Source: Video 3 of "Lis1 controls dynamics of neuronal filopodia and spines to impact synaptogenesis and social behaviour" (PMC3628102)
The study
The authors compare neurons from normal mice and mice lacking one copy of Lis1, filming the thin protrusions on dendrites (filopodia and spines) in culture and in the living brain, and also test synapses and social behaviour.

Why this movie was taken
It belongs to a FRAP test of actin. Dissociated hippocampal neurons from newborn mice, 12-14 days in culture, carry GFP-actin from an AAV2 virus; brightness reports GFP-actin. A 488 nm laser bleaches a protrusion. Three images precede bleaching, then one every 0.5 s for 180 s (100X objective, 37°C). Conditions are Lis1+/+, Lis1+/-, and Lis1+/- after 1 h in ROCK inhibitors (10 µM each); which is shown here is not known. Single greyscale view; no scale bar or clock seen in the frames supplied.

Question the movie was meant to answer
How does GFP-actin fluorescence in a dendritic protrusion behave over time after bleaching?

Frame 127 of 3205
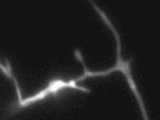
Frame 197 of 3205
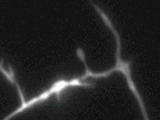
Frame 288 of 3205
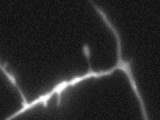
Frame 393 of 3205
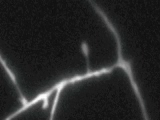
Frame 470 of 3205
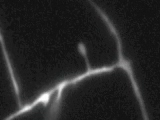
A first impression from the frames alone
The speed of remodelling questions the assumed 0.5 s image interval and so the diffusion reading of recovery. Frames: the fork travels several spine-head widths between 640 and 732, and the main neurite's spike gains about one head length between 1646 and 1737. Each step spans only about six microscope images by the notes' estimate, or about 3 s at 0.5 s per image. If the head is of the order of 1 µm (an assumption, as there is no scale), spike growth would be many micrometres per minute, fast for ordinary neuronal filopodia. Inference: the real interval may be several seconds, or images may have been dropped, consistent with about 214 images instead of 363. The same head recovery could then reflect filament turnover as well as diffusion. Movement into focus could exaggerate some speeds.

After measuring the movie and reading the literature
Published timing of this actin movie disagrees
In one movie of one normal mouse neuron, protrusions grow very fast if images are half a second apart as stated, but the paper's own figure gives conflicting times for the same images, so its speeds and recovery times are uncertain by at least a factor of two.

What cannot be settled: no timestamps, original figure pixels or soluble-GFP control were available, so the true image interval is unmeasured.

The movie is the wild-type FRAP example, the spine in Fig 3A. That gives it a scale bar and clock labels. It is one cell; the two sister movies are Lis1+/-.

The first reader was right that movement per image is large. Each image is held for 15 frames, giving about 214 images, bleached after the third. One spike lengthens in plane by 0.19 um per image, another by up to 0.35, though it begins as a blur. At 0.5 s these are 22 and 42 um/min. A fork moves 5-6 um in six images by eye. The bleached head jumps from 0.27 to 0.73 in one image while four unbleached regions change by -1 to +8%. Neither sister movie shows this jump, and both change shape far less (overlap 0.88 and 0.89 against 0.68 at 20 images).

The labels conflict. The '20 s' panel is image 18-30, not image 43 as 0.5 s requires: 0.74-1.33 s per image. The '50 s' panel ties by shape between images near 53 and near 101; neck brightness favours 101, or 0.5 s. Fig 3D points are about 1 s apart, while Methods say 0.5 s for 180 s. Even if image 53 is right, figure and Methods disagree twofold.

So doubt about 0.5 s is supported. 'Several seconds' is not shown, since it needs the figure times to be wrong too, but several measurements favour it: the fork would be roughly 30-fold or more faster than published axon zippers, the head faster than typical spine time constants of 6-17 s, and this movie alone changes so quickly. These clocks do not converge on one interval. Published spines do reach 1.1 s, with a diffusive part near 0.6 s, so the head alone does not force a longer interval.

The 'diffusion reading' is not the authors': they infer polymerization. Whether this head recovered by diffusion, filament turnover or incomplete bleaching is untested. Local brightening of 5-58% after bleaching also inflates late recovery here.

Both supplements were searched and give no interval beyond Methods. What remains is a record-keeping discrepancy in one example movie, useful as a caution against quoting speeds or half-times from it. It says nothing about the other 34 wild-type protrusions in the mean curve.

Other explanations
1. Interval of several seconds or more (first reader), about 30%, raised after checks. For: fork roughly 30-fold or more faster than published axon zippers; this movie changes far more per image than siblings; 63% of lost signal back in one image. Against: would require both the 20 s and 50 s labels and the Fig 3D axis to be wrong, and the three clocks do not agree on one value (fork tens of seconds; head about 6-15 s). A shared long interval would make sd8/sd9 recoveries slower than plotted: sd9 reaches 0.62 at about 30 images, printed mean 0.62 at 50 s, fitting 1-2 s; one spine against a mean, so weak.
2. Exactly 0.5 s and genuinely fast movement, about 25% (inside 0.5-1.3 s). For: '50 s' panel. Against: '20 s' panel, image count, 1 s plotted points.
3. Gap only between images 3 and 4 here, about 10%. For: head jump. Against: whole-image change over that step is ordinary (3.4, neighbours 3.4 and 3.5); does not explain spike or fork speed.
4. Focus or a loose process swinging: contributes to the lower spike, possibly to the fork; not evident for the upper spike.
5. Mobile monomer or incomplete bleaching for the head: compatible with any interval. Published spines show a 0.61 s diffusive component and time constants of 1.1-46.8 s. Untested here.

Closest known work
Nearest opened: PMC4736993 (passages): GFP-actin FRAP in single hippocampal spines at 0.2-0.3 s; time constants 1.1-46.8 s in populations near 6 and 15 s, plus a 0.61 s component matched by monomeric GFP. Same: preparation type, and a fast range reaching what this spine would need at 1 s. Differs: their fast component was negligible in most recordings; here most recovery is in one step.
PMC4122166 (passages): mean time constant 17 +/- 10 s; spines enlarged after bleaching in 9 of 12, a known cause of values above 1.
PMC5478281 (passages): axon zippers typically 0.3-2 um/min; olfactory axons, not dendrites at 12-14 days.
PMC9998662 (passages): dendritic filopodia at 5 s intervals; speed plots not viewed, so no ceiling taken.
PMC3628102 (source, passages): same movie.
PMC4805541: abstract opening only.
Left as new: only the mismatch between this paper's movie, figure and Methods, not biology.

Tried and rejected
Global brightness change as cause of the head jump: references move -1 to +8% in that step. My earlier use of the field total hid local brightening of 5-58% after bleaching; corrected. A post-bleach pause common to all movies: absent in sd8 and sd9. Image 43 as '20 s' panel: rejected. Automatic fork tracking: failed. Lower spike after image 110: clipped. Upper-spike tips scatter by about 1 um and its base shifts. Head tracking beyond about image 170: invalid. '50 s' match by shape alone: not unique. Checks gave no output. No literature ceiling for filopodial speed was obtained.

